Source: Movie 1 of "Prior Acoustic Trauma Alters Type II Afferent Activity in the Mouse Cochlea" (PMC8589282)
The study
The authors use a two-photon laser to destroy outer hair cells in cochleas taken from prehearing, mature and noise-exposed mice, and image how type II afferent neurons and the surrounding epithelium behave. In most experiments the calcium indicator GCaMP6f is expressed in the neurons.

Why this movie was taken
It is a control without the indicator. The tissue is an excised cochlea from a prehearing mouse (postnatal day 6-10) with no GCaMP6f in any cell type; the related figure names a Drd2-Cre animal. Green is therefore not GCaMP6f signal but whatever other light the tissue gives in the imaging channel (two-photon, 920 nm). Single panel, one image per second, played about 20 times faster than real time. The word 'ablation' appears briefly at top left just after the laser damage. No images are taken while the laser is firing (typically about 8 s in this study), so there is a gap in time. No scale bar or clock is seen in the first and last frames, and no structures are labelled there.

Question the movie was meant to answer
Without a calcium indicator, does the fluorescence of the tissue change over time, before or after laser damage, and if so where?

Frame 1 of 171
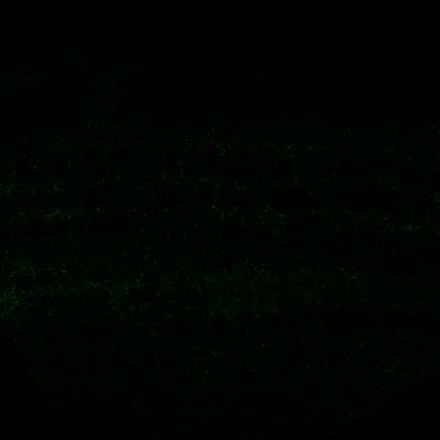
The tissue is the organ of Corti of a mouse that cannot yet hear: one row of inner hair cells and three rows of outer hair cells, held by supporting cells. Type II afferents are sparse, unmyelinated neurons whose fibres run beneath the outer hair cells, each contacting many of them. They respond only weakly to the glutamate outer hair cells release, but other work shows that they are strongly excited when hair cells rupture (PMC10899329). Escaping ATP is a likely messenger, and it also drives calcium waves through supporting cells, so these neurons may serve as damage sensors.

The laser will destroy outer hair cells here with no GCaMP6f present. Calcium may still surge, but no indicator reports it; any brightening must come from intrinsic fluorophores, which calcium could alter only indirectly through metabolism, or from damage products.

At the start the epithelium gives almost no light. The faint, patchy bands stretching across the field probably follow the cell rows along the cochlear spiral. Mitochondrial flavins are a plausible source, because two-photon light up to about 950 nm excites them whereas NADH needs less than about 800 nm (PMC10733979). No fibre or individual hair cell can be identified, and no focal bright injury is evident. This dim state is the baseline for judging change after ablation.

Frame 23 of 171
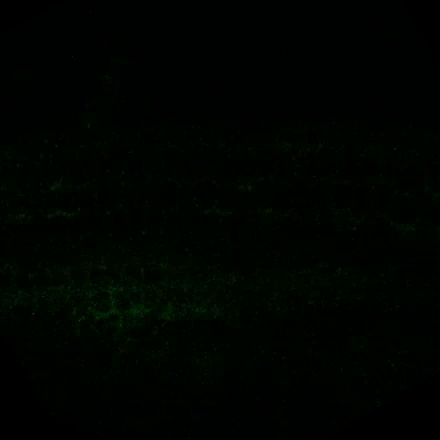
The inner supporting cells brighten spontaneously, with no sign yet that the laser has fired, so tissue without GCaMP6f is not optically silent even at rest. A spot about two hair cells wide lights up just medial to the presumed inner hair cell row at about 20 s, spans roughly six within the next second, then widens only slowly. It outlines darker, rounded cell-sized spaces, as expected of light in the cells around them. The bands among the outer hair cells stay nearly steady, which argues against a rise in overall detection or a shift of the whole tissue.

In other prehearing cochleas, supporting cells of Kölliker's organ, which lies in this place, spontaneously release ATP, which triggers calcium waves and cell shrinkage (PMC8871368). Such a wave could alter mitochondrial flavin fluorescence, or shrinkage could change how much bright cytoplasm is sampled. Both are guesses.

A smaller focal event near the outermost band, at one end of the field, came and went between about 12 and 15 s. It may be a brief response of a few lateral supporting cells, but its cause is unknown.

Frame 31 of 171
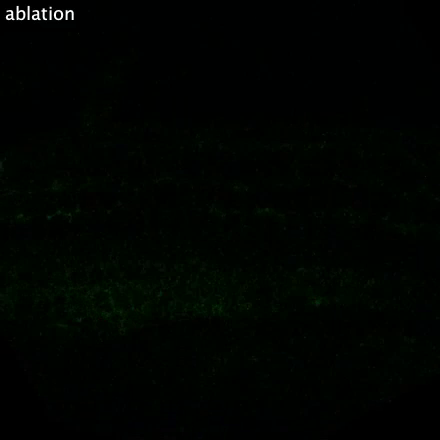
The inner supporting cells are still glowing but slowly dimming before the laser takes effect, so this light is spontaneous activity and not a response to injury. Over eight seconds the patch loses about a quarter of its intensity and evens out, keeping a width of about eight hair cells, while a smaller spot farther along the spiral brightens. In other prehearing cochleas, ATP-driven calcium waves spread through these supporting cells. A redox change following such a wave probably fits better than a focus shift, because the outer hair cell region holds its pattern throughout.

The ablation label has just appeared, but the tissue still looks as it did a second earlier: the rows keep their resting light and no wound is visible. This image therefore probably precedes the damage, and its quiet rows say nothing about the response to injury. A small pale spot at the edge of the field, level with the outer rows, appears a second before the label, so it cannot be tied to the laser.

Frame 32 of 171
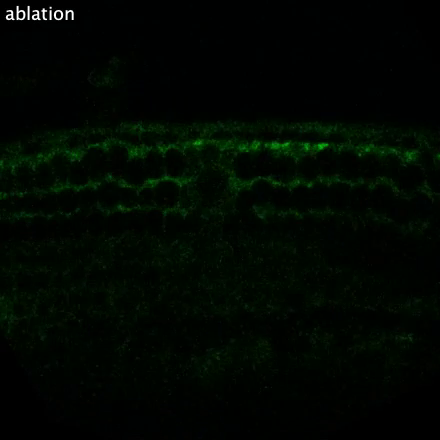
The supporting cells around the outer hair cells now glow in the imaging channel, so this tissue changes markedly after injury even without GCaMP6f. Light in the narrow strips between rows, probably Deiters' cells, is several times brighter than before, most of all along the outermost strip. The outer hair cells stand out as dark, rounded spaces. In one short stretch the pattern breaks into haze around a dark space larger than a hair cell, spanning the two outer rows, where the laser probably ruptured hair cells. Hazy light also fills neighbouring hair cell positions there.

The glow extends far along the spiral on both sides. Other work describes just such a weak, damage-evoked fluorescence in cochlear epithelium lacking GCaMP; it spreads like the ATP-dependent calcium waves and is reduced by a purinergic blocker (PMC10899329). A wave that passed during the unimaged gap is therefore the likeliest cause. A focus shift explains little, because the hair cells away from the wound lie where they lay before. The earlier inner patch has lost some light, but tissue medial to it and elsewhere along the inner hair cell region has brightened, so the response reaches far beyond the outer rows.

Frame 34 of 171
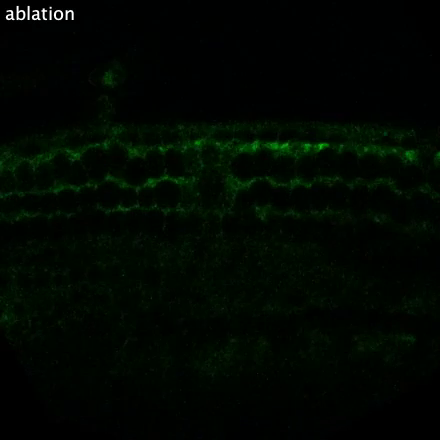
The supporting cells keep their glow about two seconds further on, with no moving front. The strips between the outer hair cell rows, including the brightest stretches of the outermost one, keep their positions and nearly their intensity. In other cochleas damage-evoked calcium waves and the matching intrinsic signal start at roughly 10-15 µm per second and then slow, and the signal already covers a large area when imaging resumes about 9 s after damage (PMC10899329). The front has therefore probably passed already, leaving these cells in a lasting bright state.

The wound stays open as a dark, hazy gap across the rows, only slightly smaller. It is too early to look for sealing by Deiters' cells.

Lateral to the rows, a patch of tissue brightens, and the stalk joining it to the epithelial edge begins to light up as well. Both were already there as very faint structures before the laser, in the same place, so they are probably lateral cells or a tissue fragment responding with a short delay, not new material moving into view.

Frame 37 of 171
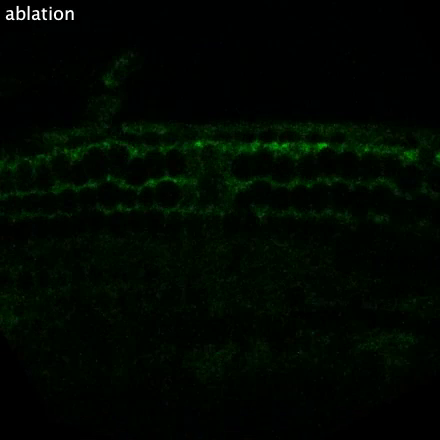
The lateral cells are still joining the response, while the supporting cells between the outer hair cell rows hold their glow. Over three seconds light extends along the isolated lateral patch, away from the epithelium, and fills the stalk that links it to the edge. These parts light in sequence within tissue that keeps its place, as expected of a signal passing from cell to cell, not of a bleb growing. The epithelial rim, probably Hensen's cells, rises and falls in separate segments at the same time: some stretches dim for a few seconds and brighten again while their neighbours do the opposite. Such independent changes do not fit movement of the whole edge.

The structure lies several hair cells along the spiral from the wound, so the laser probably did not rupture it.

The wound's dark space has begun to contract, with pale haze creeping in from its borders, and it has lost about a third of its dark area. Neighbouring outer hair cells keep their outlines, so this is a local change, though nothing yet shows what draws the borders in. The steady rows again favour a lasting state.

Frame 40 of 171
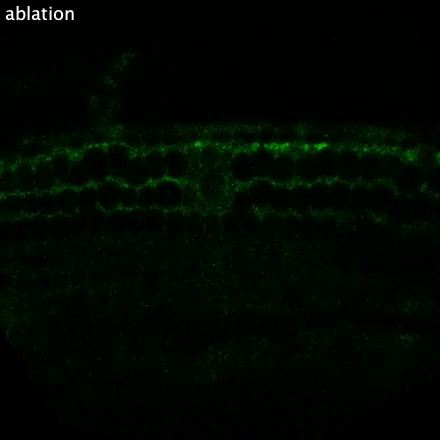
The lateral cells lose light while the supporting cells between the outer hair cell rows keep theirs, so the response is not ending everywhere at once. Over three seconds the lateral patch and its stalk dim, two stretches of the presumed Hensen's cell rim fall to about half, and the glow medial to the inner hair cells weakens too. The outer hair cell pattern does not shift, so these are probably responses ending in different cells, not tissue leaving the focal plane.

At the wound, pale haze forms a more complete border around the dark space, and that space is clearly shrinking: its dark area has roughly halved, and its borders are now less than one and a half hair cells apart. The borders approach steadily from both sides along the spiral. Deiters' cells could be pressing in on ruptured hair cells, or a swollen dying cell or a laser-made bubble could be shrinking; the outline alone cannot say which. The glow along the rows has now lasted about eight seconds, without a travelling front.

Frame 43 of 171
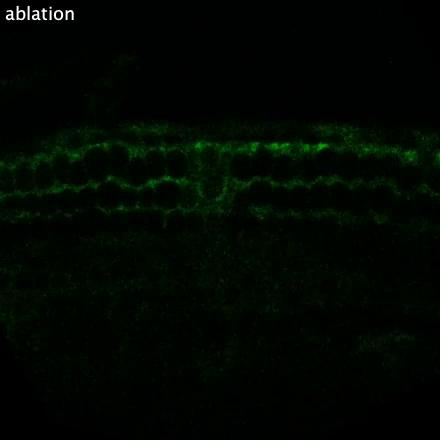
The injured space keeps closing in, now with a sharper edge. Over three seconds its pale border tightens into a U on the inner side, with faint side walls reaching toward the outermost strip, and its two sides draw to about one and a quarter hair cell widths apart as haze fills the centre. The border brightens as it tightens. It could be Deiters' cells beside the lost outer hair cells, or the membrane of a shrinking dying cell. Narrowing in one plane does not show that the epithelial surface is sealing.

The lateral stalk fades almost completely, but the rim beside it brightens again, roughly doubling within two or three seconds. Neighbouring lateral cells therefore respond at different times, and the renewed rise suggests that single cells can respond repeatedly. In other damaged cochleas, intrinsic fluorescence in isolated epithelial cells rises and falls over about ten seconds (PMC10899329).

The diffuse glow medial to the inner hair cells has thinned, leaving a faint elongated patch far from the wound. This is probably the tail of the damage response there. The strips between rows keep their glow.

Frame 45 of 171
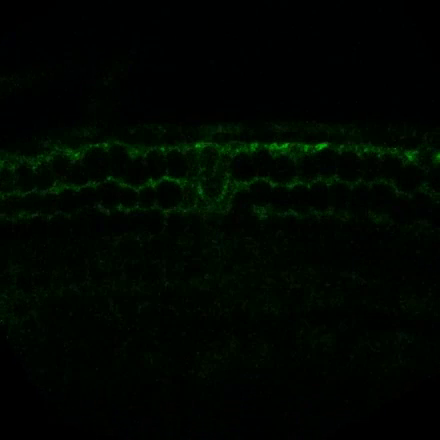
The tissue at the injury changes little over these two seconds: the U-shaped border keeps nearly the same width and grows brighter. In the outermost row, just lateral to the U, a second affected position is clear: a round profile with pale walls and dim light inside, unlike the dark intact outer hair cells on either side. It has looked like this since the first image after damage, so the laser probably affected at least two rows. It may hold a damaged hair cell that is still in place, or debris and supporting-cell cytoplasm where a cell was lost.

The lateral rim dims again, by more than half on one side of the wound, and the stalk is barely detectable, while the strips between rows hold their glow and their scalloped edges around individual hair cells stay crisp. Since the hair cells remain sharp and in place, the falling rim is better read as cells finishing a brief response than as movement out of focus.

The faint medial patch has nearly gone as well, so the response medial to the inner hair cells is ending earlier than that in Deiters' cells.

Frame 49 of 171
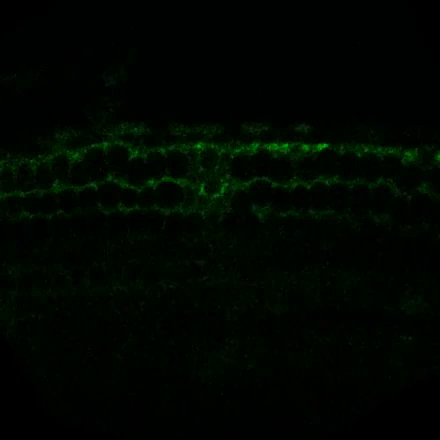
The injured space contracts further. Over four seconds the U's side walls merge into haze toward the outermost strip, its two sides come to about one hair cell width apart, and its inner edge advances by nearly half a cell, leaving a shorter, brighter cup. The borders thus move inward from several sides, continuing the approach already under way, while neighbouring hair cells stay where they were. Deiters' cells may be expanding into the lost outer hair cells' place, or the remains of a dying cell may be contracting. I would not call it sealing yet, because only one depth is seen.

Lateral to the rows, the rim lights up again as a chain of roughly cell-sized segments, and the faint stalk returns. These are probably separate lateral supporting cells, perhaps Hensen's cells, each flaring for a few seconds. Light steps from segment to neighbouring segment along the spiral at about one segment per second, much as a calcium wave passes between coupled cells, although calcium itself is not measured. Repeated flares in fixed positions do not fit tissue movement. The strips keep their glow.

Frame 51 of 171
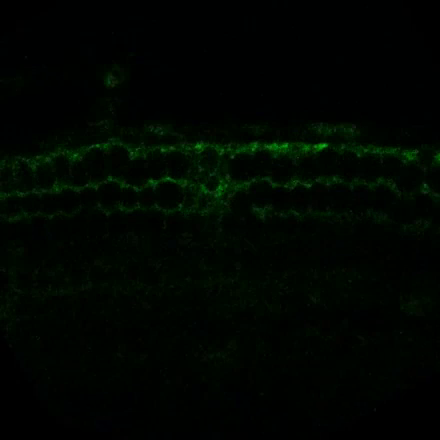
The wound's borders keep closing, a little faster now: over two seconds the gap between them falls from about one hair cell width to four fifths, the dark space narrows to a small pit, and its U-shaped border becomes a tighter V. Pale haze thickens on the inner side toward the innermost strip. This continues an approach that has run since imaging resumed and is not a sudden collapse. Outer hair cells on either side keep their outlines, so the change is local. Deiters' cells may be bulging into the lost cells' place, or a dying cell's remains may be shrinking. Closing within tens of seconds seems quick for active sealing, so passive shrinkage or slumping is probably part of it.

Lateral to the rows, the presumed Hensen's cells continue to flare one after another: segments beside the wound fade as others farther along the spiral brighten, and the isolated patch lights up again after several quiet seconds. The adjacent outermost strip barely changes. Repeated responses in cells that stay in place fit signals passing among these cells.

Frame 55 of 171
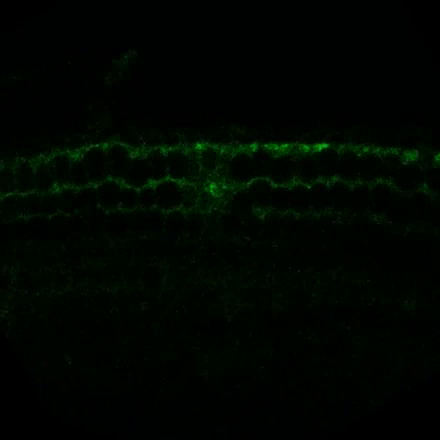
The small space left at the injury closes over in this plane. The arms of the V meet within about two seconds, forming a thin streak, and then a compact bright spot sits where the pit was. Light gathers inward as the borders converge, while neighbouring outer hair cells keep their outlines, so the event is local and completes the narrowing seen since imaging resumed, about 20 s in all. The remains of a dying outer hair cell probably condense here, perhaps squeezed by Deiters' cells; a fluid-filled bleb or bubble left by the laser could close in the same way and carry debris with it. Loss of the pit at one depth does not show that the epithelial surface has resealed. The dim profile in the outermost row stays as it was, so the damaged positions are not collapsing together.

Lateral to the rows, most Hensen's cell segments fall quiet, and the light in the isolated patch fades near its base and moves to its outer end. The tissue there stays in place, so this again looks like a signal travelling through it.

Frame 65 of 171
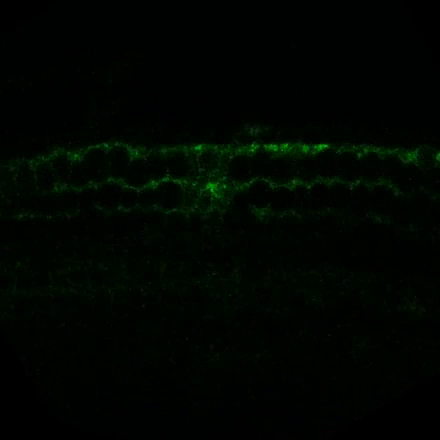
The injured site holds its collapsed form for ten seconds, so the closure lasts in this plane. The bright spot where the pit was gains light for the first three or four seconds and then steadies, still within the pale haze that interrupts the rows, and the pit does not reopen. That fits condensed hair cell remains lodged between Deiters' cells better than a brief focal excursion. The position in the outermost row remains a dim profile with hazy walls.

Lateral to the rows, the presumed Hensen's cells give their last flares: a few seconds of light on one side of the wound steps from segment to segment away from it, others answer on the far side, and at the end a single segment brightens alone. The adjacent outermost strip stays nearly steady. Brief flavin or other metabolic changes following calcium activity are a plausible cause. The isolated lateral patch has all but vanished.

Farther out along the spiral, the strips between the rows are starting to lose light at their ends, first in the two inner strips and at one end of the outermost.

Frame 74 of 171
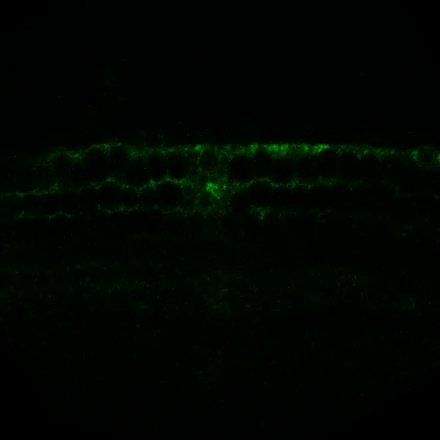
The supporting cells far from the wound are losing their glow, and they do so at both ends of the spiral. On one side, the strips on either side of the middle outer hair cell row fade from their far ends over about five seconds. On the other, the far end of the outermost strip dims. The hair cells keep their places and outlines, so tilting of the tissue is unlikely; distant Deiters' cells are probably returning to rest before those near the damage. One stretch is an exception: the far end of the middle strip had faded and now brightens again, as if its cells responded a second time.

A small spot medial to the inner hair cell row, far from the wound, brightens for a few seconds, fades, and brightens again about nine seconds later, as it has done since shortly after the laser. It behaves like one or two cells oscillating on their own.

The injury stays collapsed: the bright cluster holds its place amid pale haze, as expected of condensed hair cell remains lodged among Deiters' cells. In the outermost row the dim profile persists unchanged.

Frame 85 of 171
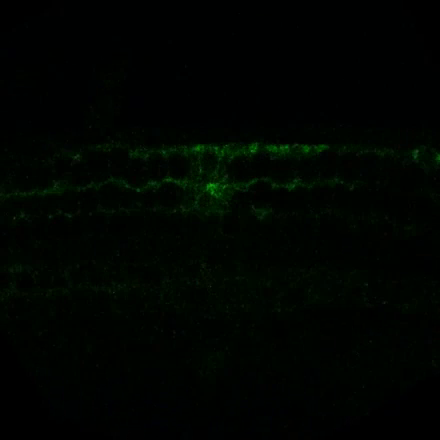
The supporting cells' glow continues to retreat toward the wound, while the injured area keeps its collapsed arrangement with no sign of the pit reopening. The outermost strip loses more than half its light toward one end and about a third toward the other. The far end of the middle strip, which had brightened a second time, peaks as a smooth line and starts to fade. These local rises and falls in tissue that keeps its place fit separate cells recovering at different times and leave no need for tilt. No front travels outward from the injury.

The bright cluster stays in place and varies in shape only from moment to moment. Fine pale lines fan out from it through the haze across the rows. These could be borders of Deiters' cells drawn in around condensed hair cell remains, although strands of debris would look similar. The dim profile in the outermost row persists between pale walls.

The presumed inner hair cell region is back at its resting level, with no new event. The small medial spot pulses once more, again after eight or nine seconds.

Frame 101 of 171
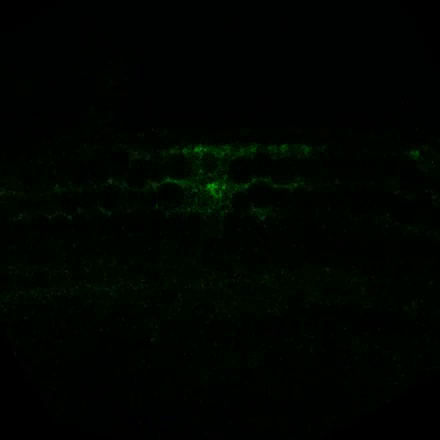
The supporting cells' glow is drawing back toward the injury from both directions along the spiral. Over sixteen seconds the outermost strip shortens at both ends, and the next strip inward weakens far out on each side, while the strips beside the wound stay brighter. The far cells fall back to their level before the laser, and their hair cell outlines remain in place, so bowing or tilting out of focus is unlikely. More probably, distant Deiters' cells are recovering their resting metabolic state first, while those near the damage stay altered longer, perhaps because they met more ATP or were themselves injured. Recovery is not perfectly orderly: one small patch at a far end of the outermost strip stays lit after its neighbours have faded.

The bright cluster stays in place as a small hook, consistent with trapped hair cell remains, and pale haze still joins the rows around it. In the outermost row the round profile keeps its width. Its inside remains brighter than that of intact outer hair cells nearby but darker than its walls, so it could be a damaged cell still in place as well as an unfilled gap.

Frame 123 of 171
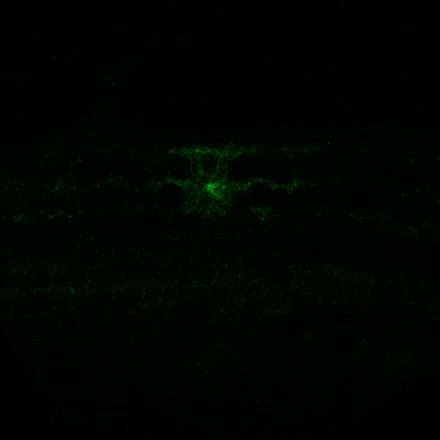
The supporting cells at the injury stay bright while those farther along the spiral keep losing their glow. Over twenty-two seconds the outermost strip shrinks gradually to a stretch spanning little more than the wound. On one side it dims strongly while the next strip inward holds nearly steady. Distance from the damage therefore sets the general order of recovery, but cells at similar distances recover at different speeds. The lone patch that outlasted its neighbours at a far end goes out within about three seconds, early in this interval.

Uniform bleaching cannot explain such uneven loss, and the light in the wound does not decay at all. It probably comes from cells with a lasting metabolic change, or from fluorescent products left by laser damage.

The bright cluster stays in place, consistent with trapped hair cell remains. In the outermost row the dim profile persists between two pale walls, probably Deiters' cell borders.

The small spot medial to the inner hair cells still pulses, but more weakly and at longer intervals, so its rhythm seems to be running down.

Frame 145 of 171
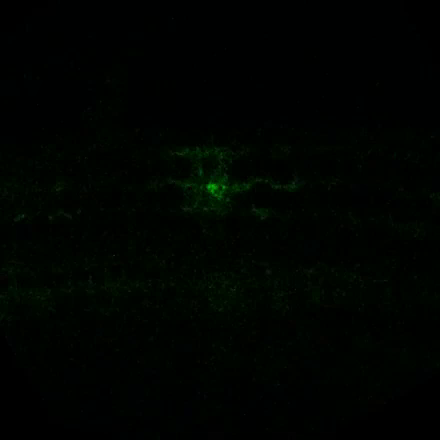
The supporting cells' glow now weakens even beside the injury, while the presumed hair cell remains stay bright, so the light in the wound probably has two sources. Over twenty-two seconds the outermost strip dims gradually where it borders the damage, and the next strip inward fades on one side, losing its arc around an intact outer hair cell. The cluster keeps its place, brightness and general form. Fading strips fit cells returning toward rest, whereas the stable cluster better fits condensed debris or fluorescent products of laser damage.

The same inward strip still holds on the other side, so recovery depends on more than distance from the damage. The round profile in the outermost row remains between its pale walls, with no sign that Deiters' cells have filled it.

In the inner hair cell region two local brightenings begin late in this interval: one at the end of the field rises over about six seconds, then another starts level with the wound. They resemble weaker versions of the spontaneous event seen before the laser, so this region is probably resuming its own activity.

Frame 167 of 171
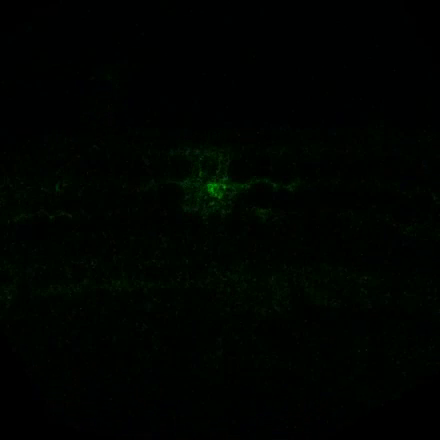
The injured epithelium is settling rather than repairing. Over twenty-two seconds the presumed hair cell remains stay fixed and undimmed among pale haze, while the strip along the outermost row loses a little more light beside the wound. The remains look alternately like a hook and a knot from moment to moment, with no lasting change of shape. The outermost-row profile still lies between two pale walls, so Deiters' cells have not visibly filled it.

On one side of the wound, the next strip inward keeps its light and still curves around an intact outer hair cell. Its persistence beside a faded neighbour points to unequal recovery among supporting cells, not uniform bleaching.

In the inner hair cell region the two local brightenings peak early and fade after roughly ten to fifteen seconds, without a clear travelling front. Such spontaneous events did not need damage before the laser and may not need it now.

Without GCaMP6f, the light that lasts is confined to the damage. The wider response, however, has risen and fallen over a minute or so much as a calcium signal might, so time course alone would not separate it from a type II response.

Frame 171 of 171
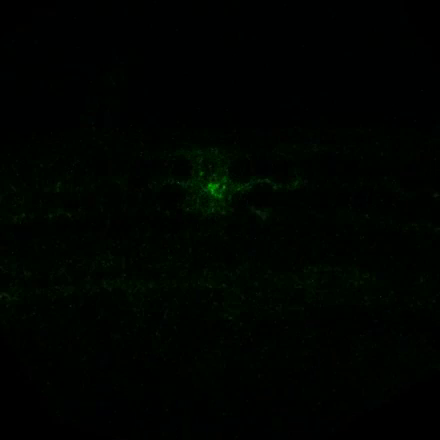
The injured epithelium ends the recording in a steady state: over these last four seconds no cell visibly changes beyond flicker. The presumed hair cell remains stay lodged in pale haze, and the next strip inward still curves around an intact outer hair cell on one side. The outermost-row profile blurs and clears from second to second, so Deiters' cells cannot be said to have filled it. A little over two minutes after damage is probably too early for complete sealing.

Away from the wound the strips are back near their level before the laser, and the hair cells there still lie where they began. The widespread glow was therefore a reversible change in living supporting cells, and only the wound kept its light.

No thin fibre lights up here, so fibre shape is the best guide for recognising a type II response when GCaMP6f is present. Place and duration are weaker guides, because the glow ran along the same rows for tens of seconds. The lasting light in the wound probably comes from damage products or a persistent metabolic change, which this channel cannot tell apart.

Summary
Outer hair cells stand in rows between Deiters' cells, with type II fibres beneath them. Other work shows that ruptured hair cells excite these fibres and, probably through ATP, trigger supporting-cell calcium waves. Without GCaMP6f, this movie shows only intrinsic light and damage products.

The tissue starts dim, but inner supporting cells brighten spontaneously at about 20 s and are slowly dimming by 31 s, before damage. In the first post-laser image (32 s, excluding the unimaged gap), presumed Deiters' cells glow far along the rows, around dark outer hair cells and a wound. Lateral cells, probably Hensen's cells, then flare repeatedly for a few seconds each, stepping from cell to cell until about 65 s. The wound's dark space narrows steadily from 32 s and closes in this plane at about 53 s, leaving a bright cluster, probably hair cell remains. From about 55 s the glow fades, first far from the wound and last beside it, back to its earlier level. By 171 s light is concentrated at the wound, where a dim round profile in the outermost row has not changed. The hair cell pattern away from the wound stays in place throughout, so tissue movement explains little of this.

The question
Yes, fluorescence changes without an indicator, before and after damage. Before it, a patch appears in the inner supporting cells (frames 20–31). After it, light rises between the outer hair cell rows, in the lateral cells and medial to the inner hair cells (from frame 32). It ends first in the medial and lateral cells (by about frames 55–65), then retreats along the rows toward the wound (frames 55–145). The wound becomes and stays bright, without decay. Weaker spontaneous events return in the inner hair cell region (about frames 137–157), and one small medial spot pulses every 8–11 s for about a minute, then more slowly. No thin, fibre-like type II response is recognisable.

The movie answers clearly whether and where light changes, but only partly what the changes mean. The same laboratory describes such light as a damage-evoked signal that spreads like calcium waves and is reduced by a purinergic blocker (PMC10899329). One cochlea without labelled cells cannot identify the fluorophore or show how typical this is, and the spread itself happened during the unimaged gap.

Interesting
1. The wound's dark space closes in this plane over about 20 s after imaging resumes, by steady approach of its borders, while neighbouring hair cells keep their outlines. Local collapse is likely (fairly sure); active Deiters' cell filling is less certain, and a shrinking bubble is possible. Z-stacks with a membrane dye and labelled Deiters' cells, with and without actomyosin inhibitors, would separate these.

2. The glow between outer hair cells lasts longest near the wound and returns to its earlier level farther out, while lateral cells give short, repeated flares. Both could be metabolic responses to ATP-driven calcium signals (moderate confidence). NADH has been proposed as the source (PMC10899329), but flavins suit 920 nm two-photon light better (PMC10733979). Imaging NAD(P)H and flavins together with a red calcium indicator, P2 receptor blockers and mitochondrial poisons would test this.

3. Inner supporting cells brighten spontaneously before damage, and weaker events recur two minutes later. They could be metabolic activity or shrinkage accompanying a supporting-cell calcium wave (low confidence, few events). A red calcium indicator with transmitted-light imaging would show which comes first, and P2 receptor blockers should reduce the events if ATP drives them.

